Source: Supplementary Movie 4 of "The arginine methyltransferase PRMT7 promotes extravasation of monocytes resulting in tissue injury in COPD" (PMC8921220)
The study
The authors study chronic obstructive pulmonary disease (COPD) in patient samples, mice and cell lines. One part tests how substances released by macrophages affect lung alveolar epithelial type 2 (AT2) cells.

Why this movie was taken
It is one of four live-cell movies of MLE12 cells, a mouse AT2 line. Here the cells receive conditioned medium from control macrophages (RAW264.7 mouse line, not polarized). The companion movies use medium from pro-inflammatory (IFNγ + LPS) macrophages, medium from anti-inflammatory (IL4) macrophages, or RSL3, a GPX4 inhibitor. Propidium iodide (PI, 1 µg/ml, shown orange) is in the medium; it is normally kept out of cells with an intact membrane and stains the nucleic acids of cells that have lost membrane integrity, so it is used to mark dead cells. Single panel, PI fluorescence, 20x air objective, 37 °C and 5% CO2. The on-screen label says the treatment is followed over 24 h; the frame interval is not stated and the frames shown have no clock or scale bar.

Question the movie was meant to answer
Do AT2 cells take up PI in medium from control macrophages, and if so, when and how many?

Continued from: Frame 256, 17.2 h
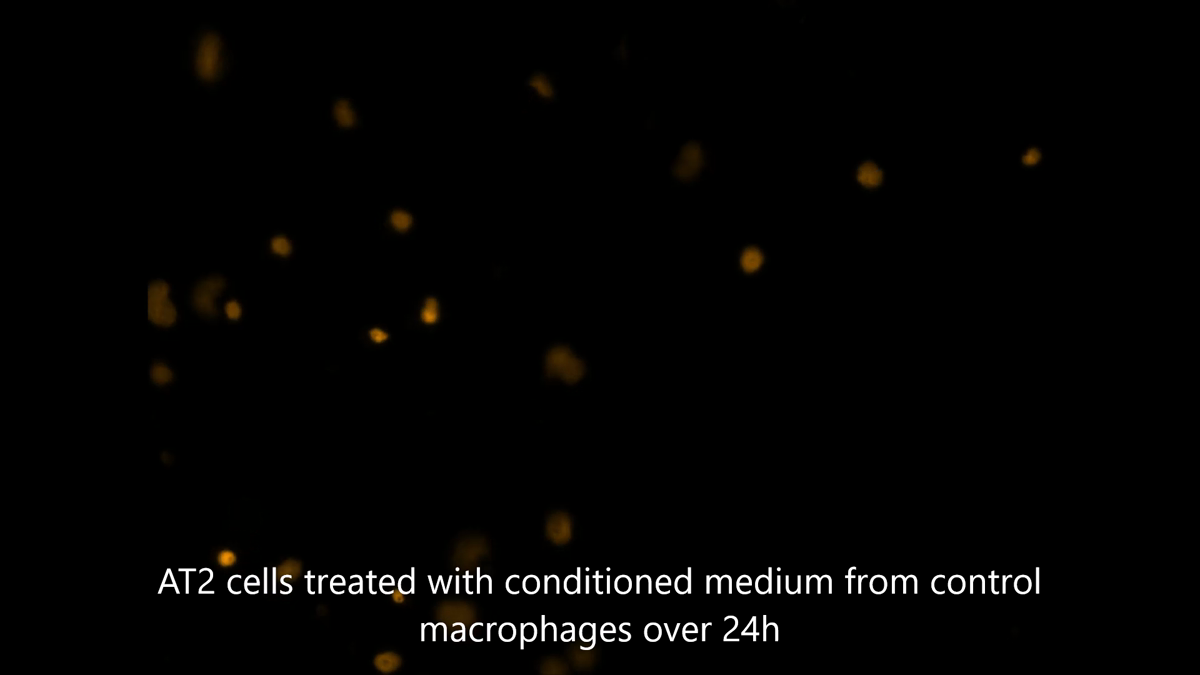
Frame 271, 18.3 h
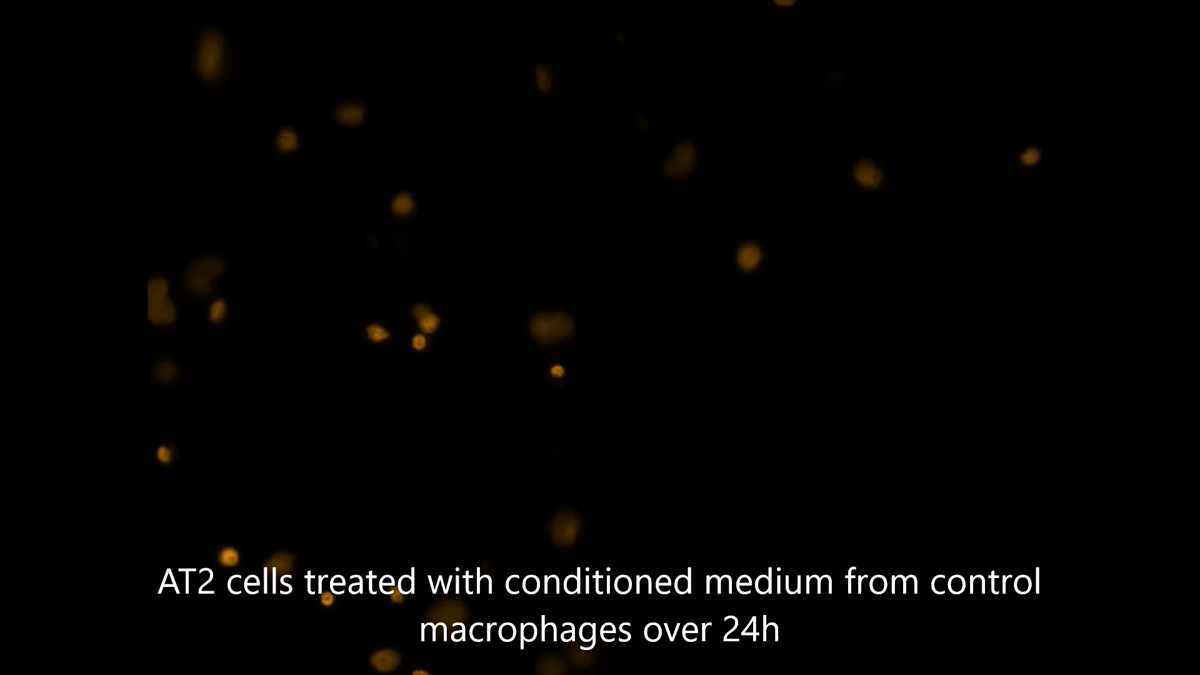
MLE12 cells keep losing membrane integrity one at a time, at a slightly faster pace, with about 30 PI-positive bodies now visible against 25. Four compact bodies light up separately: one near the caption by 17.4 h, one below the central corpse at 18.1 h, one at the left edge at 18.1 to 18.3 h, and one beside the lobed body at 18.3 h. All four were faint specks first. The left-edge cell strengthened slowly for about two and a half hours, then brightened several-fold in two images, the clearest case so far of slow leakage before abrupt failure. Whether the speck below the central corpse is the one that faded at 16.6 h is unclear, because it reappears some distance away from under that corpse.

These four new nuclei begin small and bright, supporting compaction as an early PI-positive stage. It could be chromatin shrinking before rupture, so apoptosis and lytic death both remain possible.

Corpses still move: the body that appeared at left at 17.2 h jumps farther upward by 17.4 h and then stays put, supporting transport over fresh death. The blurred body visible only at 18.1 h appears as an equally blurred corpse vanishes from the edge of the caption far below, so it is probably that corpse passing through.

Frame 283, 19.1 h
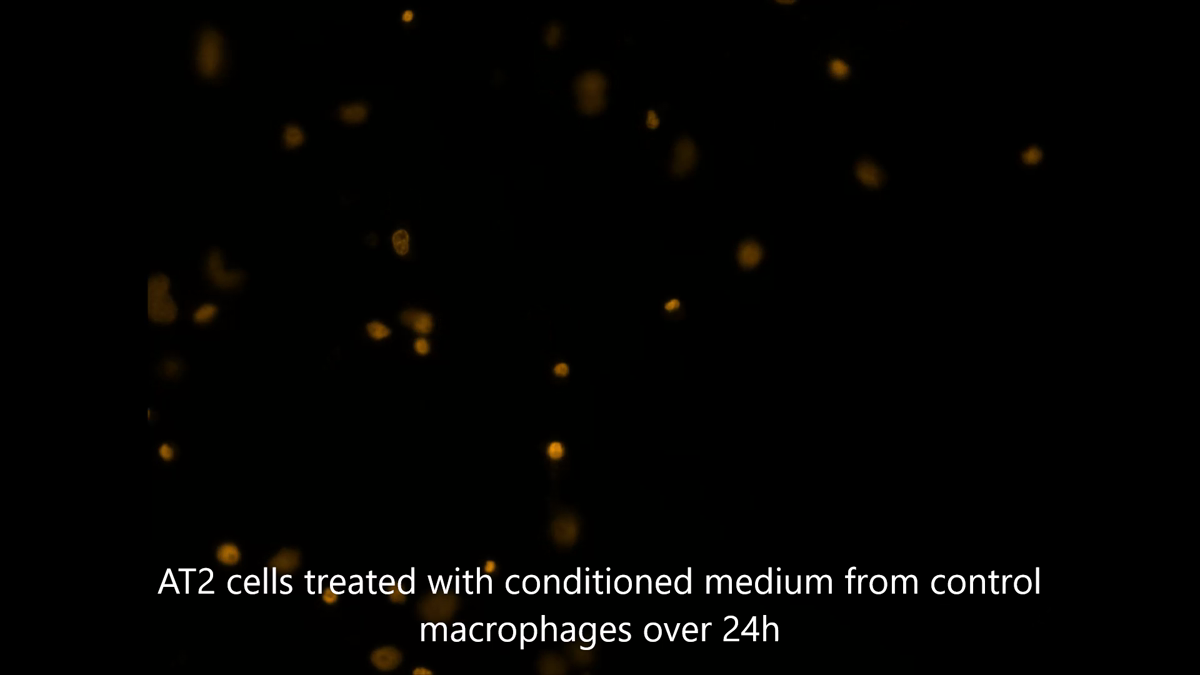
MLE12 cells now lose membrane integrity faster: about seven more become PI-positive in under an hour, leaving roughly 35 visible despite losses. They open one by one rather than together. All seven light up over faint specks; the one above the lower central corpse stays dim from 18.6 h, strengthens by 19.0 h and is bright at 19.1 h, while the cell between the centre and upper right shows only a very weak speck for about half an hour before opening. That supports slow leakage before abrupt failure as the usual course here.

The nucleus appearing above the left-hand cluster at 18.7 h is larger, with a stained rim and internal mottling, so its chromatin has not collapsed into a compact mass. This favours lytic death for that cell and shows that not every nucleus is compact when it opens.

Corpses also detach: the blurred central pair disappears by 18.6 h while a body of the same size and signal appears far above, almost certainly the same material carried there. The round corpse above the left-hand cluster likewise vanishes at 18.7 h as a matching body appears near the top edge, then leaves the field, so visible bodies still undercount deaths.

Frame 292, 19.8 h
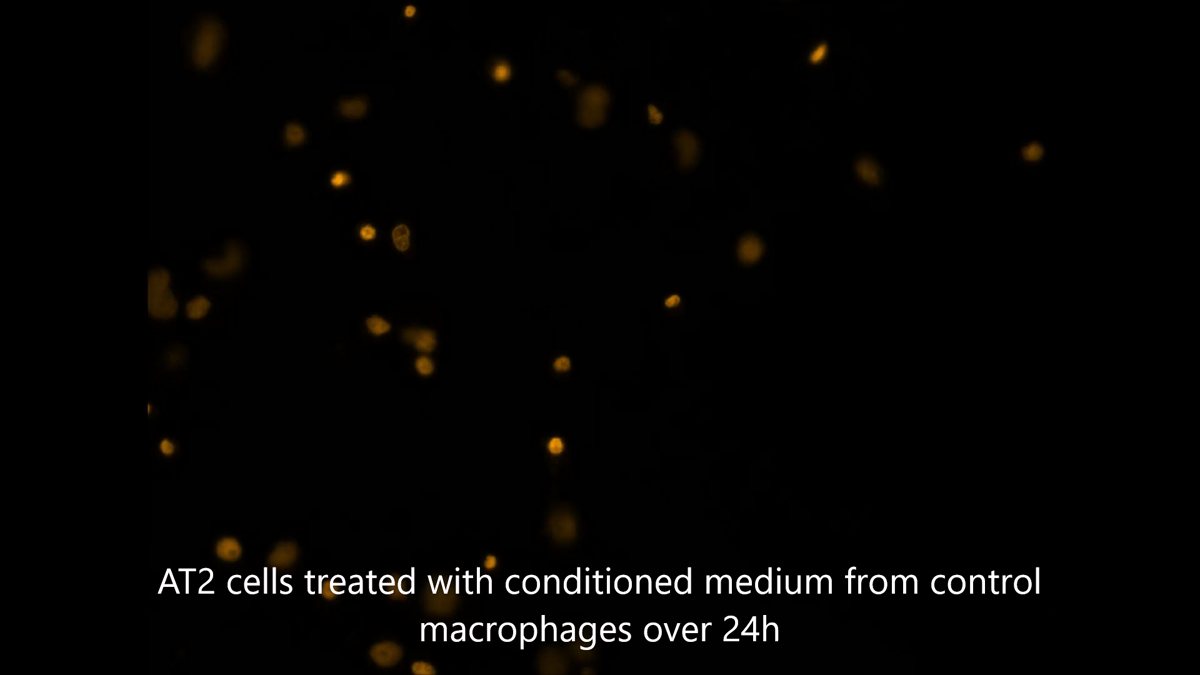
MLE12 cells continue to lose membrane integrity singly, with three new openings in about 40 minutes. That is somewhat slower than the seven in the previous interval, but the numbers are too small to show a real easing. All three seem to begin as faint specks, again consistent with slight leakage before failure. The speck beside the large mottled nucleus is bright by 19.4 h, and a two-lobed body above it lights up only by 19.6 h. The cell near the top is half-bright at 19.4 h and full by 19.6 h, so PI loading sometimes takes tens of minutes.

The first new nucleus is compact and ring-like, while its neighbour has kept its size, stained rim and mottling since 18.7 h. Both are sharp, so focus cannot explain the difference; chromatin probably condensed in one cell but not the other, through different death routes or timing. The two-lobed body could be fragmenting.

The upper-right body drifts, then narrows and brightens, probably a loose corpse turning edge-on rather than a fresh death.

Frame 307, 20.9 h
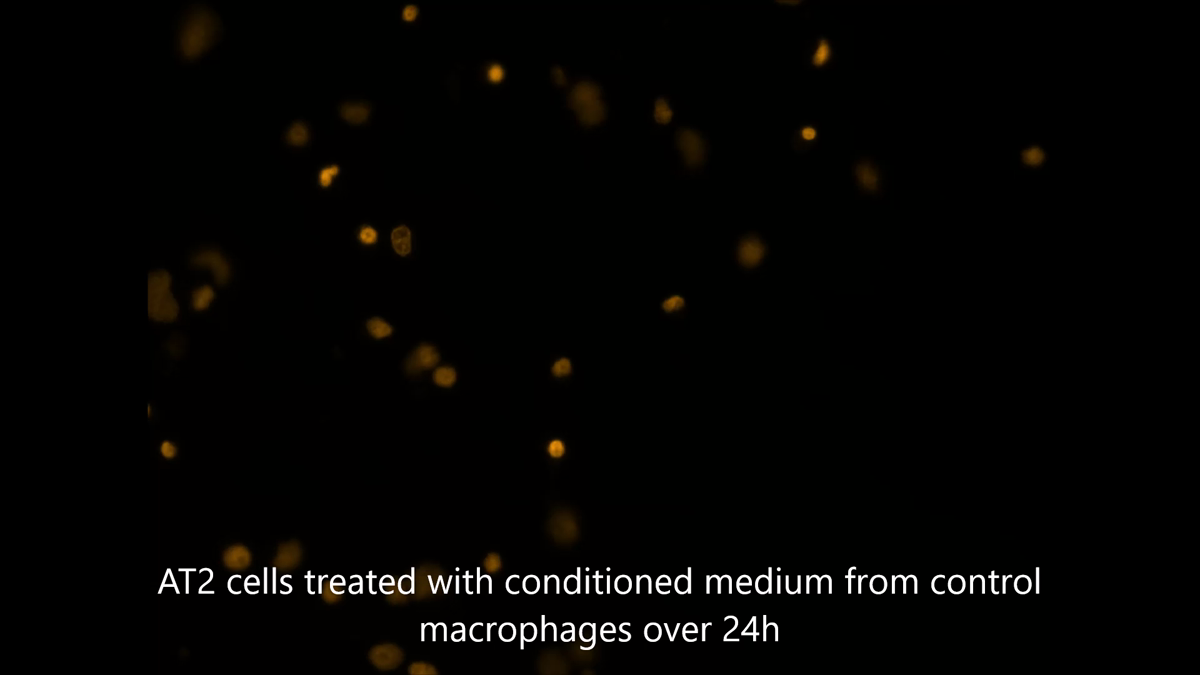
MLE12 cells now lose membrane integrity more slowly, with only one clear new PI-positive nucleus in just over an hour, after three in the previous 40 minutes. This makes the easing I doubted at 19.8 h more plausible, perhaps because the most vulnerable cells have already died, though chance could still explain it. The new nucleus, at upper right, is compact and bright at 20.9 h. An extremely faint speck had been strengthening at that place since about 20.1 h, so this cell too probably leaked slightly before it opened, and a corpse drifting in is unlikely.

The two-lobed body bends and its lobes separate more, which fits continuing nuclear fragmentation or simple rotation. Several recently opened nuclei, including the one near the caption, soften and dim, while the large mottled nucleus keeps its stained rim and slowly enlarges.

Two touching corpses left of centre shift together, mainly before 20.3 h, while their neighbour barely moves. That suggests local carriage, probably by unseen living cells.

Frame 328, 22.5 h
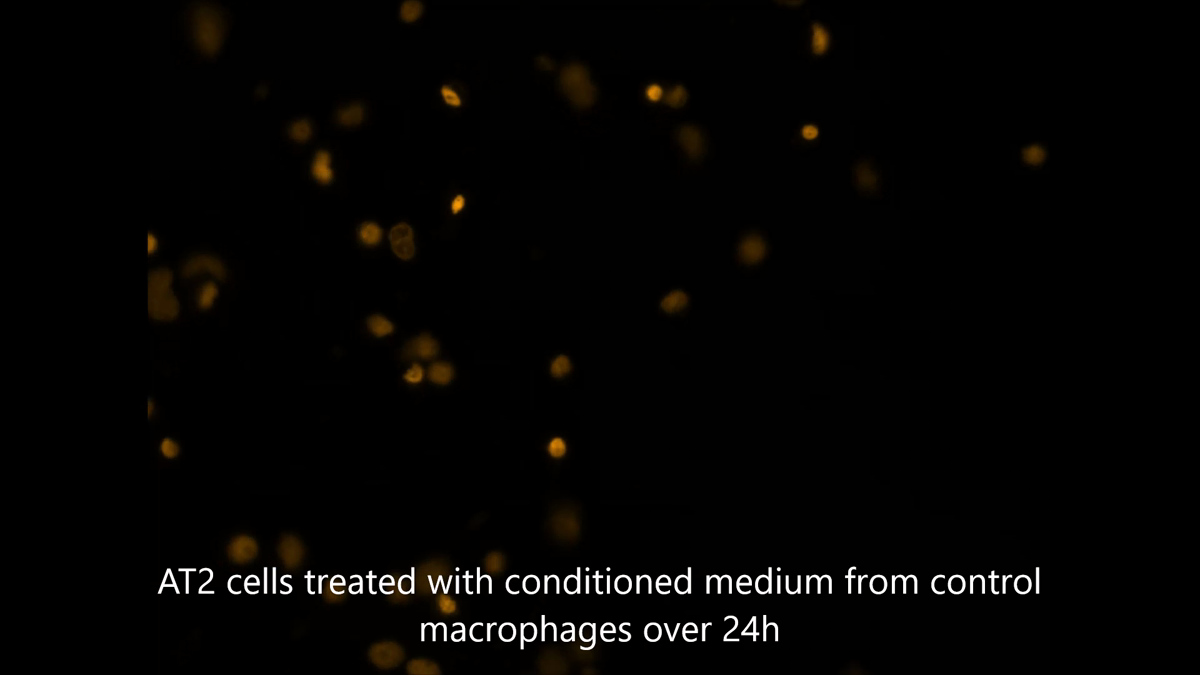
The easing I favoured at 20.9 h has not lasted: at least four more MLE12 cells lose membrane integrity in about an hour and a half. Two narrow, bright nuclei left of the upper centre open together between 21.9 and 22.2 h, both over faint specks, and another appears at the caption by 22.5 h. A body at the left edge may be a fifth, or a corpse carried in.

The cell beside the touching corpses shows the transition best: a dim ring at 21.6 h becomes a bright crescent, about as wide, by 21.9 h. PI entry therefore rose sharply without the nucleus visibly shrinking, and the dye is densest along one side of the rim. Chromatin condensed against the nuclear envelope would look like this, as in late apoptosis, but condensation also occurs in necrotic cell death [PMC9024770], so the route stays open.

A bright corpse near the top disappears by 21.6 h and a similar one appears farther right by 21.9 h, possibly the same body carried there. The two-lobed body's lobes come back together, so rotation now explains it better than continuing fragmentation. The large nucleus keeps its stained rim while it grows and dims, so it is swelling or loosening rather than collapsing.

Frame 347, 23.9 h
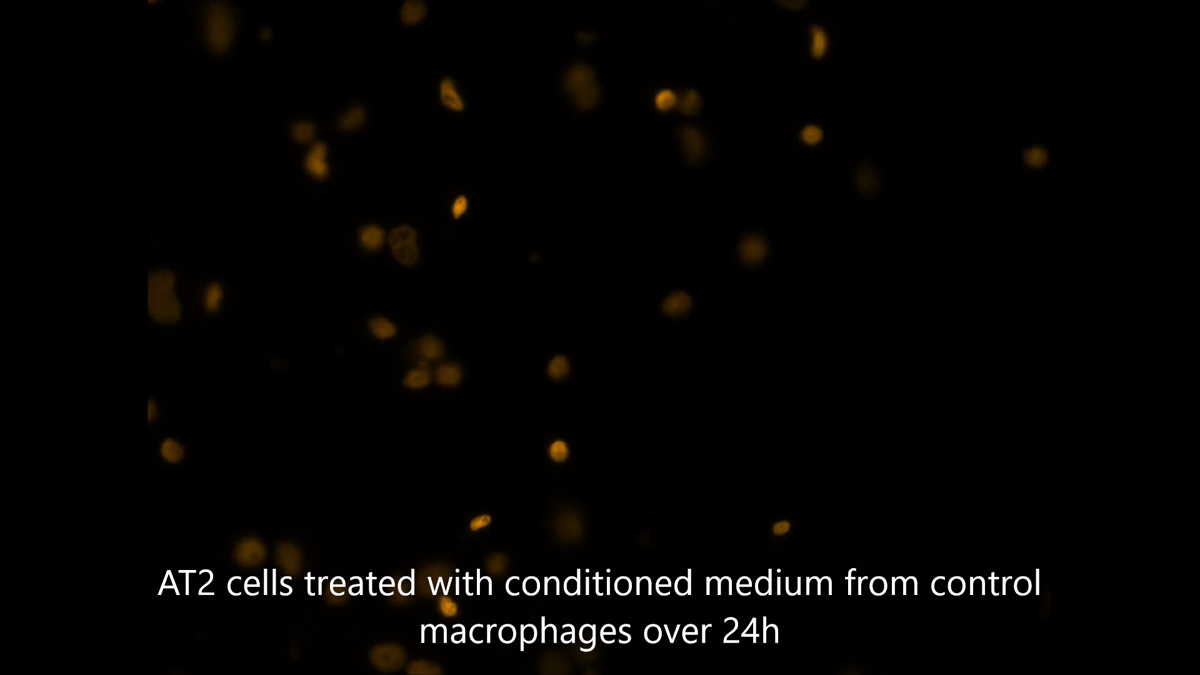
MLE12 cells go on losing membrane integrity one at a time to the end of the day, with two clear new openings in this interval. One, just above the caption, turns bright at 23.1 h over a faint speck that had grown since before 22.5 h. The other, farther right, is bright at 23.9 h; a very weak speck had been strengthening there for about an hour, so both cells probably leaked slightly before their membranes failed.

The left-edge body drifts inward, shows a ring-like outline, then disappears by 23.4 h, so it was probably a loose corpse rather than the possible fifth death. The blurred arc nearby also reshapes and is gone by 23.9 h.

The crescent nucleus beside the touching corpses broadens into a dimmer, curled ring, and a narrow nucleus near the top widens too. Their compact, bright stage was therefore transient; chromatin probably loosens after rupture.

About 40 PI-positive bodies remain visible. Control medium thus accompanies delayed, asynchronous death, but without a total cell count or medium-only control, neither the fraction dying nor the macrophage contribution can be judged.

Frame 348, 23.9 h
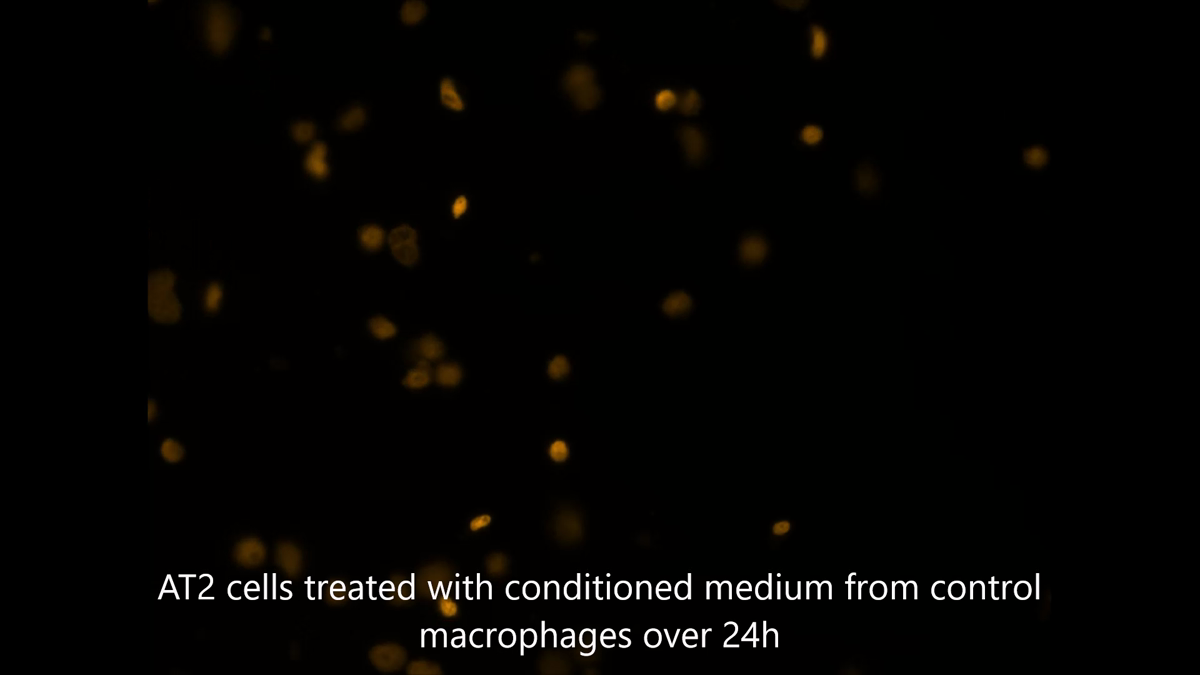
The MLE12 cells show no change in membrane integrity because this is the same image as in the previous frame, still held on screen: every corpse keeps its position, outline and brightness, and only the caption begins to move. No culture time has passed, so the stillness says nothing about whether death has stopped. About 40 bodies remain PI-positive, with an opening in this very image, so death had not clearly reached a plateau. Whether this is ordinary turnover, exhausted medium or an effect of control macrophage products remains open.

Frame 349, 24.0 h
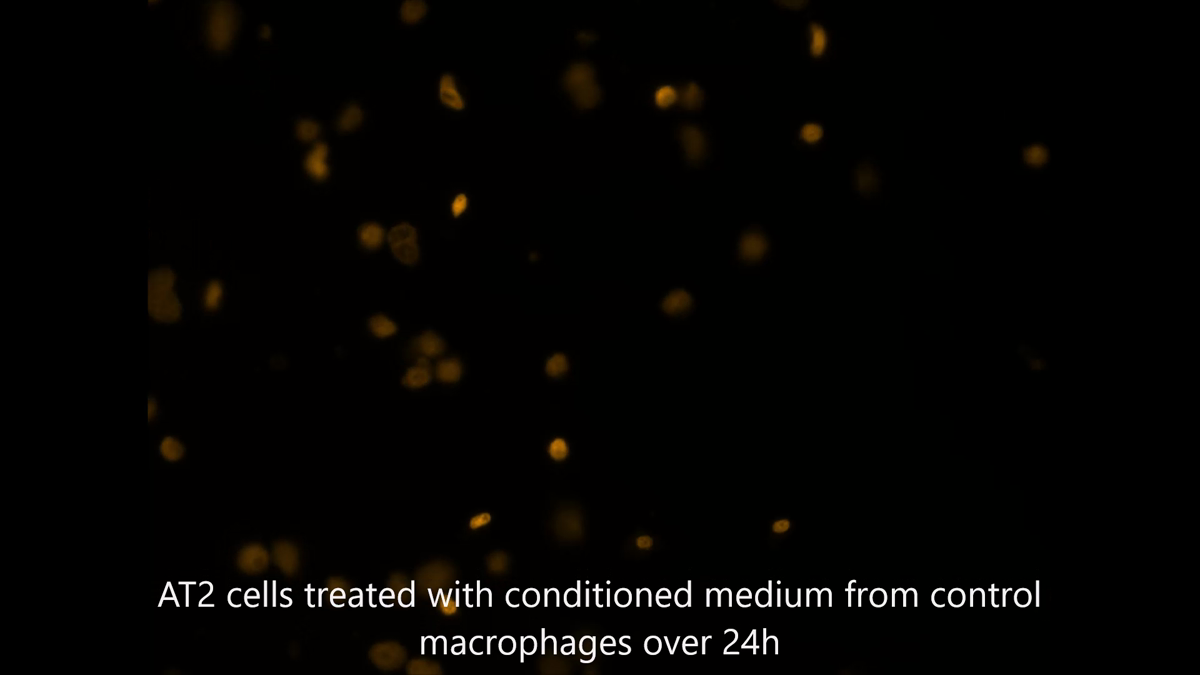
One more MLE12 cell loses membrane integrity just above the caption, between the dead cell's blurred remains and the nucleus that opened at 23.9 h. A faint speck lay there in the previous two images and is now a compact, sharp PI-positive nucleus with a brighter rim, again consistent with slight leakage before failure. A dim new speck near the right edge is too weak to count as a death.

The two blurred corpses at lower left draw closer and move toward the caption while most other nuclei shift very slightly the opposite way, so these two are probably being carried locally.

Deaths are therefore still accumulating at the end, without a visible plateau, in control macrophage medium.

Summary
MLE12 cells, standing in for alveolar type 2 cells, exclude PI while their plasma membranes are intact. When a membrane fails, PI enters and binds nucleic acids, chiefly in the nucleus, so each bright body reports a lost barrier but not the death route. Here the cells also receive products secreted by control macrophages. None was bright at the start. One cell opened at about 1.9 h, and it was still the only clear death at 7.2 h. From about 8 h, cells opened mostly individually: about 8 PI-positive bodies were visible at 10.3 h, 23 at 15.6 h after a burst near 14 h, 25 at 17.2 h, 35 at 19.1 h and 40 by 23.9 h, with one more opening in the 24.0 h frame and a few more in the images after it. Cells that opened in place nearly always showed a faint speck first; new nuclei were usually compact and bright, then broadened. Loose corpses were carried about or lost, so visible counts are not cumulative deaths. The movie holds 121 images, each shown for three frames, which over 24 h would be 12 minutes apart; on that count the labels run about 1.4 h early at the start and 0.8 h late at the end.

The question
Yes: AT2-line cells take up PI in control macrophage medium, mostly after about 8 h, reaching about 40 visible bodies without a clear plateau. The movie answers whether and roughly when clearly, but how many only partly. The nearly dark 0.0 h frame, the single cell at 3.7 h and the rising numbers at 17.2, 20.9 and 24.0 h show it. The companion movies set the scale. Counting bodies clear of the caption, ten are reached at about 14 h here and in IL4-macrophage medium, but at about 6 h in inflammatory-macrophage medium and 5 h with RSL3; at 10.3 h the counts are about 6 and 7 against 43 and 62. Control medium therefore behaves like IL4 medium, with late, slow death, and the inflammatory medium adds an early wave. This is one field per condition. Living cells are invisible, so the fraction dying is unknown, and without a medium-only control even the slow deaths here cannot be assigned to macrophage products.

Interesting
First, cells that open in place nearly always show a faint speck that strengthens for tens of minutes to more than two hours, then brightens several-fold within one or two images; bodies seen to be carried in have no speck. Slight leakage may precede full failure, perhaps through small pores of the kind described in the final stage of ferroptosis [PMC10657445], but a weak background signal in dying cells is possible, and at least one speck faded without opening. I am confident of the pattern, unsure of the cause. Faster imaging, no-PI controls and impermeant dyes of different sizes would test it.

Second, nuclei that opened in place and could be followed roughly doubled in area over about three hours as their peak signal fell. Compact nuclei that later broaden also appear in all three companion movies, including RSL3, so compactness does not identify apoptosis. One nucleus here opened large, with a stained rim and internal mottling. I am fairly sure of the shapes, not the routes. Annexin V, a caspase-3/7 reporter and lipid-peroxidation imaging, with caspase or ferroptosis inhibitors, would test this.

Third, loose corpses repeatedly jump many diameters between images, keeping nearly the same PI signal, and almost all go toward the same side of the field while attached nuclei stay put. Fluid flow or a tilted dish explains this better than pushing by living cells. It matters for counting, because an arriving corpse looks like a fresh death. Transmitted-light imaging and counting only bodies that open over a speck would separate the two.

